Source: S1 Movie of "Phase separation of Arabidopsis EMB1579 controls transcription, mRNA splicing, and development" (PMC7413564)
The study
The authors study EMB1579, a plant-specific Arabidopsis protein whose sequence carries a nuclear localization signal. They compare mutants with wild type, follow the tagged protein in living cells and test the purified protein in vitro.

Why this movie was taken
It is part of the basic description of where the protein is in living root cells, followed over the cell cycle. The plants are emb1579 mutants carrying the EMB1579 gene fused to tandem copies of GFP (TGFP) under its own promoter. Green is EMB1579-TGFP, the only marker; there is no separate DNA, membrane or cell wall marker. Single panel, spinning disk confocal; Z-stacks (1 µm steps) were taken every 2 min. How each stack was turned into one image is not stated. 20 frames, with printed times from 0 to 38 min. The last frame has black corners with no image data. Arrows in the movie were added by the authors. Scale bar 5 µm.

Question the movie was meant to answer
Does the distribution or level of EMB1579-TGFP in root cells change over the cell cycle, and if so, where and when?

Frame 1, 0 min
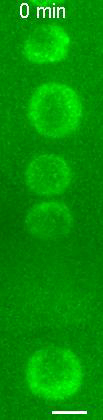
These are cells of a growing Arabidopsis root, apparently stacked in a single file that lengthens as its members divide. EMB1579 carries a nuclear localization signal, so importins should carry it through the nuclear pores during interphase. When a plant cell enters mitosis its nuclear envelope breaks down, and any nuclear protein must then disperse, bind chromosomes or the spindle, or be degraded, before daughter nuclei rebuild and import resumes. Following EMB1579-TGFP, expressed from its own promoter in the mutant, tests which of these happens and whether its level changes.

At the start most cells are holding EMB1579 in the nucleus, well above the weak signal around it. Within each nucleus the protein is finely grainy and richest toward the periphery; the dimmer centre is probably the nucleolus, from which it seems partly excluded. The two largest nuclei, nearly 8 µm across, are bright and may be late in interphase. Two smaller, dimmer nuclei lie close together and could be sisters from a recent division, although size and spacing alone cannot prove it. Between this pair and the lowest nucleus a long stretch has only faint, diffuse signal; it could be a mitotic cell with dispersed EMB1579, or simply a cell whose nucleus is out of focus.

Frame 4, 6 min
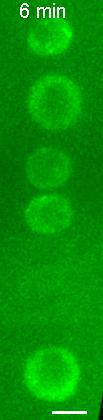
The cells that hold EMB1579 in their nuclei stay in interphase, or at most early prophase, for these 6 minutes: all five nuclei keep sharp outlines, so their envelopes are probably intact and import is still retaining the protein. In the lowest nucleus EMB1579 now forms a complete shell around a round, dim core, which strengthens the idea that the nucleolus largely excludes it. The upper large nucleus fades slightly, but its cytoplasm fades with it, so this need not mean protein is leaving. Within the close pair, one nucleus dims while the other brightens, and the cytoplasm beside each follows; that fits focus or local brightness shifts better than cell-cycle control.

The long stretch below the pair is more telling. No nucleus comes into view there, and its haze is clearly stronger than the cytoplasm around the pair, favouring a mitotic cell with dispersed EMB1579, though an out-of-focus nucleus remains possible. The nuclei above have moved together about 1 µm away from the lowest one, perhaps through growth of the intervening stretch or nuclear movement.

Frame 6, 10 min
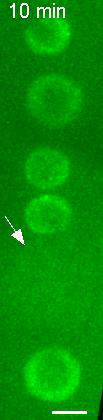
The cell in the long stretch still has EMB1579 spread through its cytoplasm, with no nucleus gathering it. The haze stays broad and stronger than around the neighbouring nuclei, with no bright chromosome- or spindle-shaped structure. If this cell is in mitosis, most of its EMB1579 is soluble rather than held on chromosomes, and some clearly survives. The authors' arrow now marks the end of this stretch beside the close pair, where a daughter nucleus might form, but I cannot resolve an outline there yet.

The other cells keep EMB1579 inside rounded nuclei. The upper member of the pair brightens again together with its cytoplasm, which supports a focus or local brightness effect. The upper large nucleus keeps fading. Leakage should brighten the surrounding cytoplasm, yet that cytoplasm has dimmed steadily too, so much of the fading is probably not EMB1579 leaving the nucleus. The difference between its shell and dim core now narrows, which could be a first sign of prophase reorganisation. The lowest nucleus, still bright, argues against bleaching alone.

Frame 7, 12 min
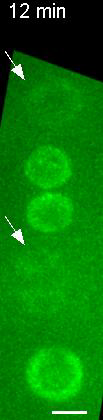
The cell with the upper large nucleus has apparently entered mitosis. Its EMB1579 shell, still a clear ring at 10 min, is now a faint, broken trace barely above the cytoplasm, and the authors mark it with a new arrow. As the nucleus empties, the cytoplasm below and beside it brightens, reversing its steady dimming since 0 min. That is what nuclear envelope breakdown spilling soluble EMB1579 would produce. Averaged across the visible cell the signal drops far less than in the nucleus, so most of the protein probably disperses, though some degradation cannot be excluded. The pair and the lowest nucleus stay sharp and bright, so bleaching or a general focus shift is unlikely. No chromosome-shaped signal replaces the ring.

In the long stretch, the even haze is resolving into two weak patches with a slightly dimmer band between them. They lie where sister nuclei would form, so this cell is probably in telophase and beginning to re-import EMB1579, but neither patch has a nuclear outline yet. The topmost nucleus has merely left the imaged area.

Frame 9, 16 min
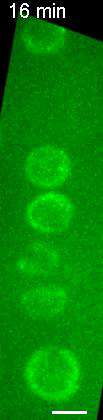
The dividing cell is now rebuilding two daughter nuclei and gathering EMB1579 back into them. Both became recognisable by 14 min and are better defined at 16 min, which strongly supports the telophase reading of the long stretch. They lie about 6 µm apart along the file and are flattened across it, as expected of sister chromatin masses just separated. The upper one is lobed, with a bright spot at one end; its envelope is probably sealing around still-compact chromatin. Both remain dimmer than the interphase nuclei, so recovery is partial. Because GFP generally matures over many minutes, so quick a return suggests import of protein that survived mitosis rather than new synthesis.

The upper mitotic cell has gone the other way: its last trace of a ring vanished by 14 min, leaving uniform haze. EMB1579 there concentrates on no visible chromosome or spindle structure. Dilution through the cell could explain the loss, though partial degradation remains possible. The pair and lowest nucleus still retain EMB1579, so both changes are specific to the dividing cells.

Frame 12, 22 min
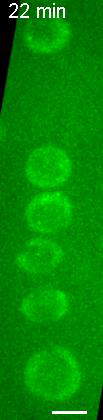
The two new daughter nuclei are consolidating, with sealed envelopes probably allowing steady import. The upper one, lobed at 16 min, closes into a continuous oval by 18 min, with EMB1579 at its rim and a dimmer interior. The lower one gains EMB1579 faster at first, though its outline stays less even and brighter at one end. Both still stand out from the cytoplasm only about half to two thirds as strongly as the close pair, so recovery is incomplete. Their centres move from about 6 to 7 µm apart, opening space where a phragmoplast would build the cell plate, though neither is labelled.

The lowest nucleus is now losing EMB1579 contrast: its bright shell weakens stepwise while the nucleus stays about 8 µm across. This cell may be entering prophase, but its cytoplasm dims too, as around the upper nucleus earlier, so the fading is not clear evidence of leakage. The pair's steadiness argues against bleaching alone.

The upper mitotic cell still shows only haze 10 min after its ring broke, with no daughter nuclei, so its EMB1579 remains dispersed.

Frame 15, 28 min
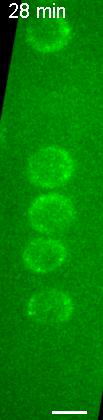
The cell with the lowest nucleus has now apparently entered mitosis. At 24 min EMB1579 still fills a large, round nucleus, but rim and core are nearly equal, possibly because the nucleolus is dispersing; the upper nucleus showed a similar narrowing just before its ring broke. By 26 min the nucleus has vanished, leaving only haze through 28 min. A loss within about 2 min fits nuclear envelope breakdown releasing soluble protein. The cytoplasm beside the former nucleus, which had been dimming, turns slightly brighter at 26 min, favouring dispersal over wholesale degradation, though the difference is small. Again, EMB1579 marks no chromosomes or spindle.

Meanwhile the two daughter nuclei keep rebuilding. The upper one rounds up, with a sharper, grainy EMB1579 rim around a dim interior, probably including a re-forming nucleolus, and it has overtaken the lower one. The lower one now lags, its protein concentrated at both ends.

The upper mitotic cell still has no daughter nuclei 16 min after its ring broke, so EMB1579 stays dispersed through much of mitosis.

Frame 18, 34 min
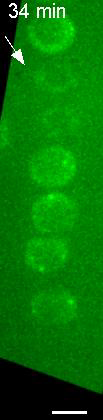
The upper mitotic cell is now finishing division and starting to gather EMB1579 into two daughter nuclei. Its haze stays nearly uniform at 30 min and is barely patchy at 32 min, when the authors' arrow returns. By 34 min two faint, broken outlines lie about 6 µm apart along the file, much like the first dividing cell's daughters at the same stage. This cell has therefore been followed from ring breakup at about 12 min to first recovery, roughly 20 min of dispersal. In other Arabidopsis root cells envelope breakdown precedes anaphase by only about 7 min (PMC12012799), so EMB1579 probably stays dispersed well after the chromosomes begin to part. The quick return probably reflects re-formed envelopes importing EMB1579 that survived mitosis, so wholesale degradation looks unlikely.

The older daughter nuclei show no clear further gain and stay about 7 µm apart, but each now holds a distinct bright spot of EMB1579. Their slight dimming is shared with the cytoplasm, so it need not be protein loss.

The lowest cell still shows only haze 8 min after its nucleus vanished, consistent with continuing mitosis, although part of it has left the imaged area.

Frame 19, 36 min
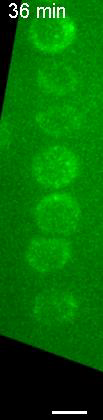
The upper dividing cell is refilling both daughter nuclei with EMB1579. The faint, broken outlines of 34 min are now recognisable nuclei, grainy inside and brighter than the cytoplasm. The upper one is nearly round, while the lower remains flattened across the file. Their centres stay about 6 µm apart, so the change over these 2 min is accumulation in place rather than further separation, probably import through newly sealed envelopes. Both stand out from the cytoplasm only about half as strongly as the interphase nucleus just above, with its bright EMB1579 rim, so recovery is only beginning. This second division repeats the first one's sequence, which makes dispersal and return look like a regular feature of mitosis here.

The close pair stays in interphase. The older daughters gain nothing clear. The lower one looks weaker and more broken, but the cytoplasm around it has dimmed in step, so a local fall in imaging brightness or focus is likelier than loss of EMB1579. What remains visible of the lowest cell shows only haze, with too little in view to follow its exit from mitosis.

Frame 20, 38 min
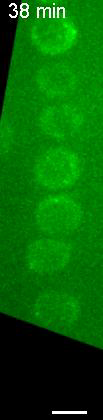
The newest daughter nuclei are still rebuilding. The lower one, flattened at 36 min, is now rounder, with EMB1579 outlining more of its edge, probably as its chromatin decondenses and the nucleus expands. The upper one shows no clear gain, and their centres stay about 6 µm apart. Both remain much dimmer than the interphase nucleus just above, so import has only partly restored the protein.

The lower of the older daughters keeps a rounded, grainy outline, so EMB1579 is still held there, but it is at its faintest and lies against the edge of the imaged area, where the cytoplasm is also dimmest. Some 24 min after they became recognisable, the upper older daughter comes close to the pair beside it in brightness relative to its cytoplasm, while the lower one does not. Whether fuller levels need further import or new synthesis cannot be judged from this uneven field.

Across the movie, EMB1579 is nuclear in interphase, disperses around apparent envelope breakdown, and returns at telophase. Dispersal complicates judging its total level. The lowest cell's mitotic exit was not captured.

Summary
EMB1579 is a nuclear protein in interphase root cells, where import and an intact envelope keep it concentrated as a grainy, rim-rich signal around a dim core that is probably the nucleolus. Three cells in this apparent file show parts of a mitotic cycle. The first already had only haze at 0 min; two weak patches appeared at 12 min and became recognisable daughter nuclei by 14 min, then consolidated. In the second, the nuclear ring broke up at 12 min and was gone by 14 min, while its cytoplasm brightened. EMB1579 then stayed dispersed until two daughter outlines appeared at 34 min, and these filled in part by 38 min. The third lost its nucleus between 24 and 26 min; its exit was not captured. Envelope breakdown probably releases soluble EMB1579, and import after the envelope re-forms probably recovers it. The close pair kept its nuclei throughout, arguing against bleaching or a general focus change as the cause.

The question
The movie answers the question of distribution clearly and that of level only partly. EMB1579 is nuclear in interphase (0 and 10 min), disperses at apparent mitotic entry (12 min in the upper cell, 26 min in the lowest), and returns to daughter nuclei at probable telophase (12 to 16 min, then 34 to 38 min). It marks no chromosomes or spindle that I can see. Nuclear signal therefore falls and recovers. The brighter cytoplasm at each loss shows that at least part of the protein disperses, but total protein cannot be measured, because dilution, focus, uneven imaging brightness and partial degradation are not separated. Only one cell is followed from nuclear loss to return, stages are inferred without DNA or envelope markers, and G1, S and G2 cannot be distinguished.

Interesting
First, both nuclei seen entering mitosis dim for several minutes beforehand, but their cytoplasm dims too, so this is weak evidence for leakage. In vertebrate cells a nuclear GFP does leak before the lamina breaks (PMC8823707). What repeats here is that the shell and dim core become more alike in the last frame before the loss, perhaps as the nucleolus disperses. Confidence is low with two cells; envelope and nucleolar markers plus an inert nuclear GFP would test it.

Second, one cell kept EMB1579 dispersed for about 20 min, whereas other Arabidopsis root cells take about 7 min from envelope breakdown to anaphase (PMC12012799). Return is therefore probably a telophase event, after which the older daughters gained most of their nuclear contrast within about 4 to 14 min. Import of surviving protein would explain this; later synthesis is possible. Photoconverting EMB1579 before mitosis, or blocking translation, would separate old from new protein.

Third, EMB1579 is grainy and rim-rich, with small bright spots in some nuclei, notably at 34 min, that stand well above the noise. The study's other root movies show discrete nuclear EMB1579 compartments around a dark core; one regains signal within about half a minute of bleaching, and two fuse. The spots here are probably such compartments, absent from the mitotic haze as far as this movie resolves. Confidence is moderate; faster, sharper imaging through mitosis would show whether they dissolve at breakdown and re-form in daughters.

